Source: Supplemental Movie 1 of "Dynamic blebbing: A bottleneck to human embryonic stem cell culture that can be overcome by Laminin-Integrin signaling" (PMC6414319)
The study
The authors detach cultured cells, put them in new dishes and film them by time-lapse, to characterise blebbing (rounded membrane protrusions at the cell surface) and its relation to attachment in human embryonic stem cells, with other cell types for comparison.

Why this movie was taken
It is part of a comparison of four cell types after replating. From the order in the text it should be human prostate cancer cells (called HU145 in the paper); the caption does not name the cells, and mouse embryonic fibroblasts, filmed at the same interval, cannot be fully excluded. No drug treatment is mentioned. Single-panel phase contrast, 40x objective, no fluorescent marker, in a BioStation IM incubator microscope. The printed clock gives about 1 min per round, from 1 s to 9 min (rounds 1 to 10 of 241); many file frames are repeats. Scale bar 10 µm.

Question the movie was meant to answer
What do the surface and shape of these cells do in the first minutes after plating, do they form blebs, and do they attach to the dish?

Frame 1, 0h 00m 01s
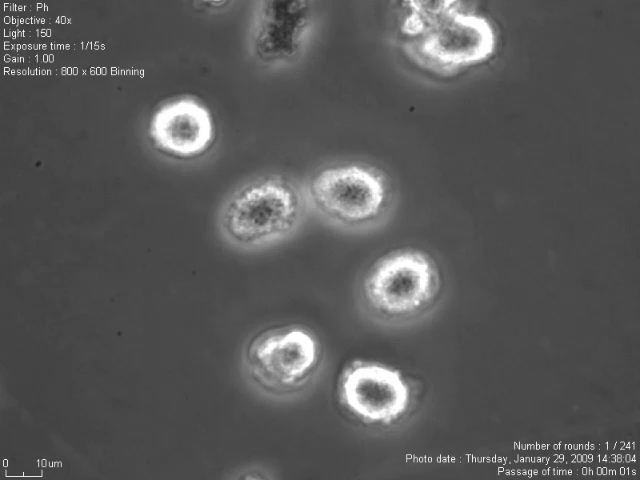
These are single cells, probably human prostate cancer cells, just detached and replated, so they have lost the adhesions that held them spread. In a cell like this, an actomyosin cortex lies beneath the membrane and squeezes the cytoplasm. Where the membrane peels off the cortex or the cortex breaks, pressure pushes out a bleb; in other cells this takes 10 to 30 s, after which actin and myosin reassemble beneath it and pull it back over one to two minutes (PMC4632591). Integrins binding the dish can instead anchor the cell and let it spread. The movie asks which behaviour these cells show, though at one image per minute a bleb's inflation would fall between rounds, and a fast bleb could come and go unseen.

At the start most cells are rounded, about 15 to 20 µm across, and their intense phase-bright rims show that they are still thick, with no broad lamella. Their surfaces already differ: the uppermost complete cell is nearly smooth, while the two lowest carry pale, thin-edged lobes and small bumps, consistent with blebs, although a single image cannot separate these from early ruffles or lamellae. One central cell is duller and granular, either flatter or in poorer condition, and the dark granular body at the upper edge may be a dead cell. Attachment cannot yet be judged.

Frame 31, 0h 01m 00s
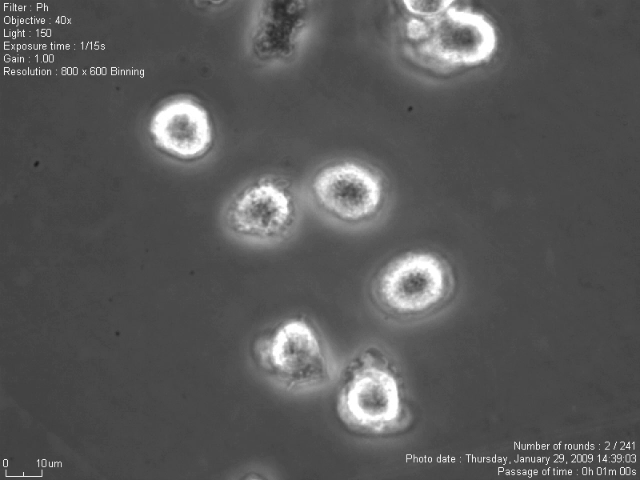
The cells are already reshaping their surfaces strongly within one minute, so the cortex is probably active before any clear spreading. The lowest cell pushes out a granular, irregular projection about 5 µm long on the side where it had only small bumps, and rounded, pale lobes now border its opposite side. Its neighbour changes from round to wedge-shaped, with a lobe on one flank and a granular corner pointing toward the lowest cell. The rounded lobes fit pressure-driven blebs; the ragged, granular projections could equally be actin-driven ruffles or early contact with the dish. One interval cannot show whether any lobe inflated and retracted.

The granular central cell also changes outline and becomes brighter and more compact, which weakens the earlier suggestion that it is in poor condition. The cell to its lower right shifts about 4 µm, while the uppermost complete cell, the granular cell and its round neighbour move 1 µm or less, so it is probably not firmly anchored. The smooth uppermost complete cell barely changes, so activity differs between cells.

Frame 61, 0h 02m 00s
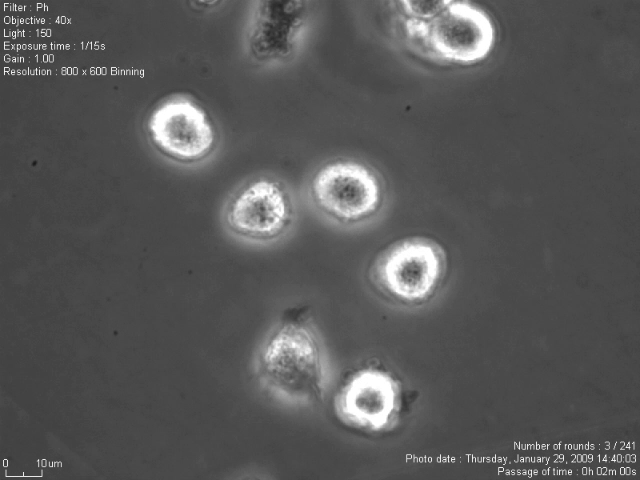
The two lowest cells are now switching protrusions within a minute, and one may be starting to flatten onto the dish. The left one loses most of its bright rim and its rounded side lobe, elongates, and puts out a small phase-dark, angular sheet about 5 µm across at one end and a pointed extension at the other. An angular, ragged outline suggests an actin-driven lamellipodium gripping the substrate rather than a pressure-filled bleb, which would tend to round up; darkness alone would not separate the two. The dulling could also mean damage, so the next rounds must show whether the cell stays flat.

The lowest cell withdraws most of its granular projection, leaving small bumps, so that was not a lasting attachment. Its rounded corner lobe also disappears, and a dark, ragged projection appears on that flank. Retraction within a minute fits actomyosin contraction, in blebs or ruffles alike.

The granular central cell becomes smoother, and one cell of the uppermost pair draws in its pale lobes. The cell above the lowest one shifts a further 3 µm, in a new direction, and changes shape, so it still seems weakly anchored.

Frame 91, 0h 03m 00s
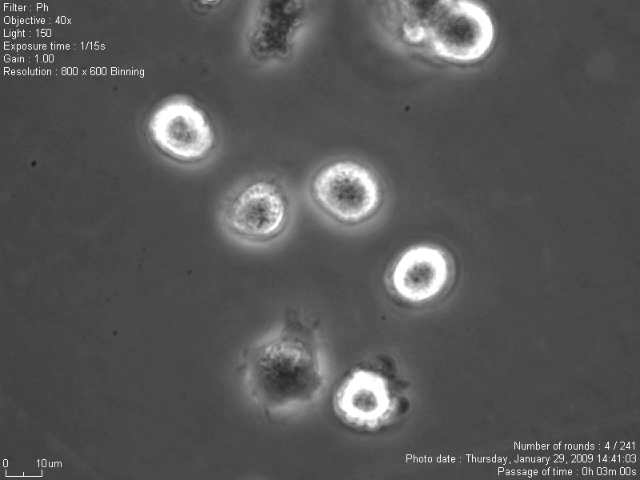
The left of the two lowest cells is now probably attaching and spreading: integrin contacts would hold its edge while actin polymerisation pushes it outward. It stays flat for a second minute, widens from roughly 17 to 22 µm, turns dark through its centre, and its narrow sheet becomes a broader, paler one with short spikes around the margin. This organised outward growth makes damage less likely, though not excluded. Its pointed extension toward the lowest cell has gone, so edges are still being remodelled.

The lowest cell remains thick but replaces its ragged flank projection with several dark lobes, 3 to 5 µm across. Their rounded outlines suggest blebs, and their darkness does not argue against this: in another movie of this study, cells covered in large, unmistakable round blebs show lobes just as dark. Small ruffles remain possible.

One cell of the uppermost pair also loses its bright rim and darkens, perhaps spreading, perhaps deteriorating. The granular central cell dims slightly. The cell above the lowest one draws in its pale flank, rounds up and shifts another 2 to 3 µm, still weakly anchored.

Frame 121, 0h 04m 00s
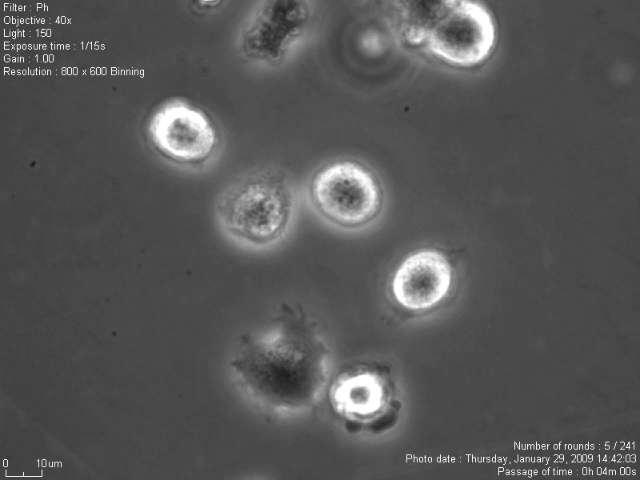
More cells now seem to be engaging the dish, each on its own schedule. The left of the two lowest cells widens from about 22 to 26 µm, and its narrow sheet merges into a broader, ragged margin with short spikes on several sides. A third minute of outward growth strengthens the case for actin-driven spreading on integrin contacts. The granular central cell may be following: its bright rim breaks up, its outline widens and a fuzzy dark fringe appears, so its earlier dimming was probably early flattening, though deterioration remains possible.

The lowest cell loses its discrete flank lobes and shows new rounded, dark ones on its underside in this view, where it had only small bumps. This fast turnover at new sites favours blebbing, but inflation itself is not seen. The cell above it still shifts more than 2 µm, so it is not yet held, but it extends faint, thin processes at opposite ends, possibly probing the dish. The smooth uppermost complete cell and the granular cell's round neighbour barely change.

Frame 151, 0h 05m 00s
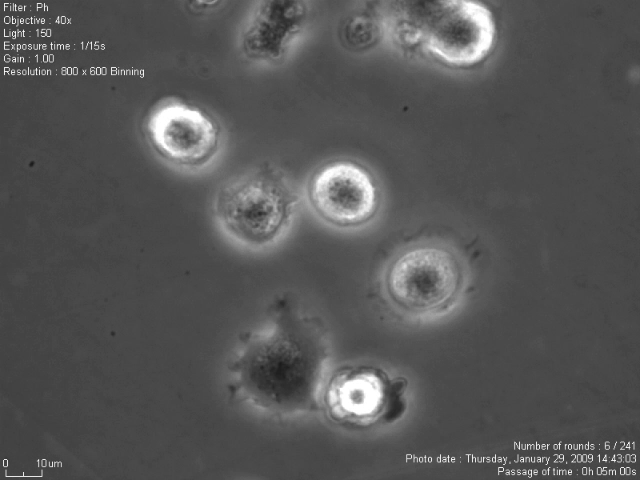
The cell above the lowest one now appears to catch and flatten abruptly, supporting the idea that its thin processes were probing the dish. Within a minute its bright rim fades, its body widens from about 16 to 19 µm, and a faint margin with dark tips surrounds it, about 30 µm across in all. It also stops drifting, moving less than 1 µm after 2 to 4 µm in each earlier minute, so new integrin contacts are probably holding it while actin pushes the edge outward. Swelling after damage could also dull the rim, but would not readily explain the peripheral tips.

The left of the two lowest cells stays about 26 µm wide, its spikes changing into dark knobs, so it remodels its margin without net widening. The granular central cell keeps its fringe and extends small points toward its round neighbour, consistent with continued attachment. The smooth uppermost complete cell begins to change too: its bright rim thins on the side facing the granular cell, perhaps the first sign of flattening there.

The lowest cell replaces its underside lobes with a dark flank cluster and clear, rounded lobes around its rim, strengthening the case for blebbing while it remains thick. A small granular body near the uppermost pair comes into focus, probably settling onto the dish.

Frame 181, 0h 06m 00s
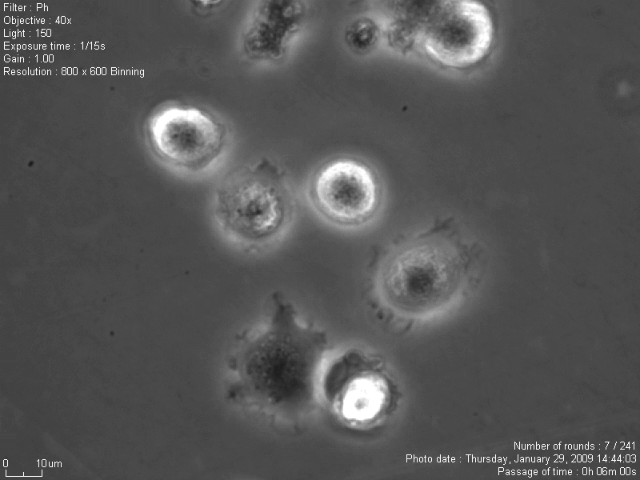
The cell above the lowest one keeps spreading, which makes real attachment more likely than swelling after damage. Its body widens from about 19 to 24 µm, its bright rim almost disappears, and dark tips multiply around its margin, as expected if actin pushes the edge outward while new integrin contacts hold it.

The left of the two lowest cells gains little width, but its long extension narrows and sharpens between inward-curving edges. Its tip is probably anchored while actomyosin tension draws in the membrane beside it. The granular central cell loses its points toward its round neighbour and forms a dark, ragged tip elsewhere, so it is still testing contacts.

The lowest cell loses its flank cluster and now bears large, rounded, dark lobes on the side facing its spreading neighbour, while its bright core shifts about 2 µm the other way. Renewed blebbing fits, though the cell may also have rolled. The uppermost complete cell continues the change begun a minute ago: its rim thins further on the side facing the granular cell and a pale margin widens there, which makes early spreading more likely than a passing flicker.

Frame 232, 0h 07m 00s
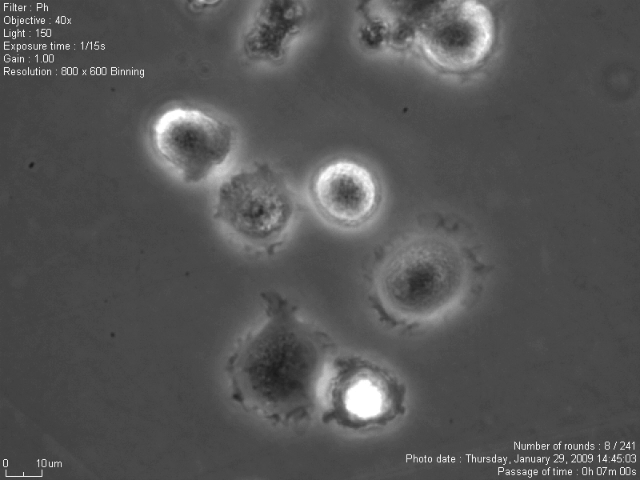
The uppermost complete cell now breaks its symmetry, supporting the earlier hint of spreading. It loses its bright rim on the side facing the granular central cell and pushes a dark lobe with two blunt corners that way, while its body shifts only about 1 µm, so this is outgrowth rather than movement of the whole cell. Thinning there fits actin-driven spreading on new contacts, though broad blebs are possible.

The lowest cell replaces its large rounded lobes with a dark, ragged collar and knobbed corners around a still very thick core. Loss of such lobes within a minute fits bleb retraction; the collar could be many small blebs or the cell's first flat skirt on the dish.

The left cell smooths into a teardrop, its knobs giving way to short dark arcs, while its long extension keeps its place and broadens at the tip, as an anchored process would. The cell above the lowest one holds its width but rebuilds its margin similarly, so these edges turn over without net spreading. The granular central cell darkens further and its ragged fringe extends toward the uppermost complete cell, favouring flattening. The bright cell of the uppermost pair joins in, its rim dimming as a ragged margin appears. The granular cell's round neighbour changes little.

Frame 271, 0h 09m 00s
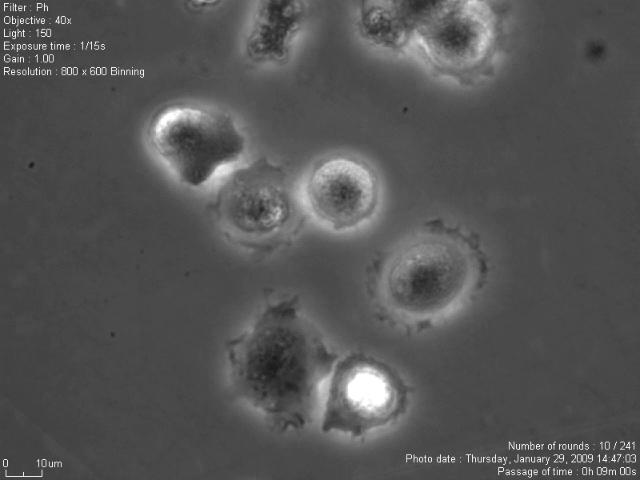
Attachment is now spreading through the group, including cells that had held out. The uppermost complete cell widens its dark lobe into a sheet with two pointed corners and an inward-curving edge between them. A bleb would tend to stay rounded, so this favours actin-driven spreading, with the corners probably anchored and tension drawing in the edge between, although that edge faces the granular cell, which could instead be holding it back.

The lowest cell's collar becomes a smoother, angular skirt with a pointed corner, making a first flat contact with the dish more likely than many small blebs. Its core stays thick and slides about 2 to 3 µm away from that corner, as it could if the corner were held. A rounded lobe about 3 µm across facing its neighbour appears at 8 min and is gone by 9 min, as expected of a bleb, though a ruffle could be as brief. Blebbing and attachment may therefore overlap in one cell.

The left cell loses its teardrop shape as its extension's neck broadens, and it puts out a dark wedge toward the lowest cell. The granular cell's pale margin widens. Its round neighbour finally dims at the rim and gains small bumps on its margin, probably early spreading, while the bright cell of the uppermost pair extends the ragged margin it already had.

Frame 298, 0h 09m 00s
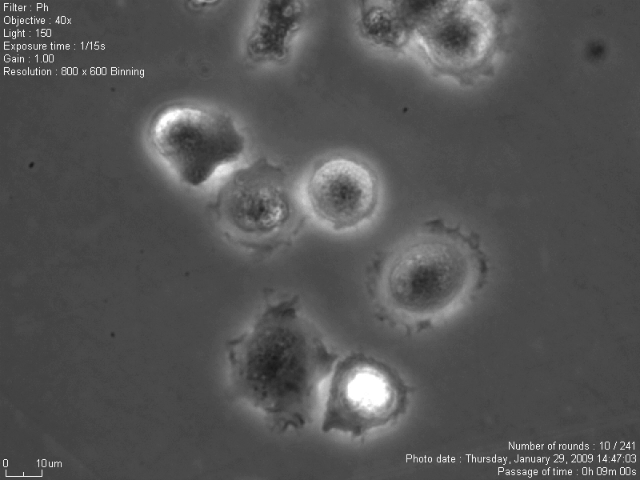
No biological time passes here: the clock still reads 9 min and round 10, and every cell keeps the same outline and margin because this is a repeat of the same exposure. The stillness therefore says nothing about whether the cells have stopped blebbing or settled into stable adhesions.

Taken as the state at 9 min, the cells are at different stages of attachment. The left of the two lowest cells, the one above its neighbour and the granular central cell are the flattest, with no intense rim left and ragged margins that suggest contact with the dish. The uppermost complete cell is flat on one side and still thick on the other. The lowest cell still has a thick, very bright core inside its dark skirt, and the granular cell's neighbour is still nearly round, though dimmer. Integrin engagement and cortical relaxation probably proceed at different rates in each cell, but phase contrast shows neither directly, and later rounds must show whether these contacts last.

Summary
Freshly replated cells lack the adhesions that held them spread, so cortical actomyosin probably keeps them round. Blebs form where pressure pushes membrane off the cortex. Attachment requires integrins to grip the dish while actin pushes the edge outward; none of these molecules is visible here.

At 1 s most cells were thick and phase-bright, and the two lowest carried lobes. By 2 min the left of these two had lost most of its bright rim and put out an angular sheet; by 4 min it was about 26 µm wide. The cell above the lowest one drifted 2 to 4 µm every minute until 4 min, then stopped and flattened at 5 min behind a margin of dark tips. The granular central cell flattened from 4 min. The uppermost complete cell thinned its rim on one side from 5 min, pushed out a lobe there at 7 min and had a cornered sheet by 9 min. The lowest cell exchanged lobes through 6 min, then formed a collar that became an angular skirt by 9 min, still around a thick core.

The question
This movie answers the question partly. Within minutes the cells remodel their surfaces and most begin to flatten, probably attaching: compare 1 s with 5, 7 and 9 min. Persistent flat margins, and the end of drift in the cell above the lowest one, are the best evidence, although adhesions are not shown directly. Blebbing is likely but unproven. It is clearest in the lowest cell, whose lobes change site nearly every minute from 1 to 6 min, with another present at 8 min and gone by 9 min; their rounded, dark form resembles smaller versions of the unmistakable blebs in another movie of this study. One-minute sampling misses inflation and most of retraction, so ruffles remain possible. In spreading fibroblasts, an early blebbing phase gives way to continuous protrusion (PMC2581916), and the lowest cell's change from lobes to skirt would fit that order. Nine minutes cannot show whether attachment lasts, and cell identity is inferred.

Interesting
1. The lowest cell keeps a very bright, compact core while a dark skirt grows around it (7 to 9 min), when its neighbours had dulled as they widened. High cortical contractility may coexist with edge spreading. The shape is clear; the cause is a guess. Test: image F-actin, myosin and membrane every few seconds, with and without blebbistatin.

2. Some protrusions point toward neighbours: the uppermost complete cell and the granular cell extend toward each other (7 min), and the left cell sends a wedge toward the lowest (9 min). The uppermost cell's sheet then has an inward-curving edge facing the granular cell, so a neighbour might attract protrusion or block it. Chance is plausible with so few cells; confidence is low. Test: compare protrusion angles and edge shapes in sparse and paired platings.

3. The left cell and the cell above the lowest one rebuild their ragged margins with little net widening after about 5 to 6 min. Adhesions there may be short-lived, or the edges may contract periodically, as in late fibroblast spreading (PMC2581916). Turnover is fairly certain; its cause is open. Test: TIRF imaging of paxillin and actin on defined matrix every few seconds.

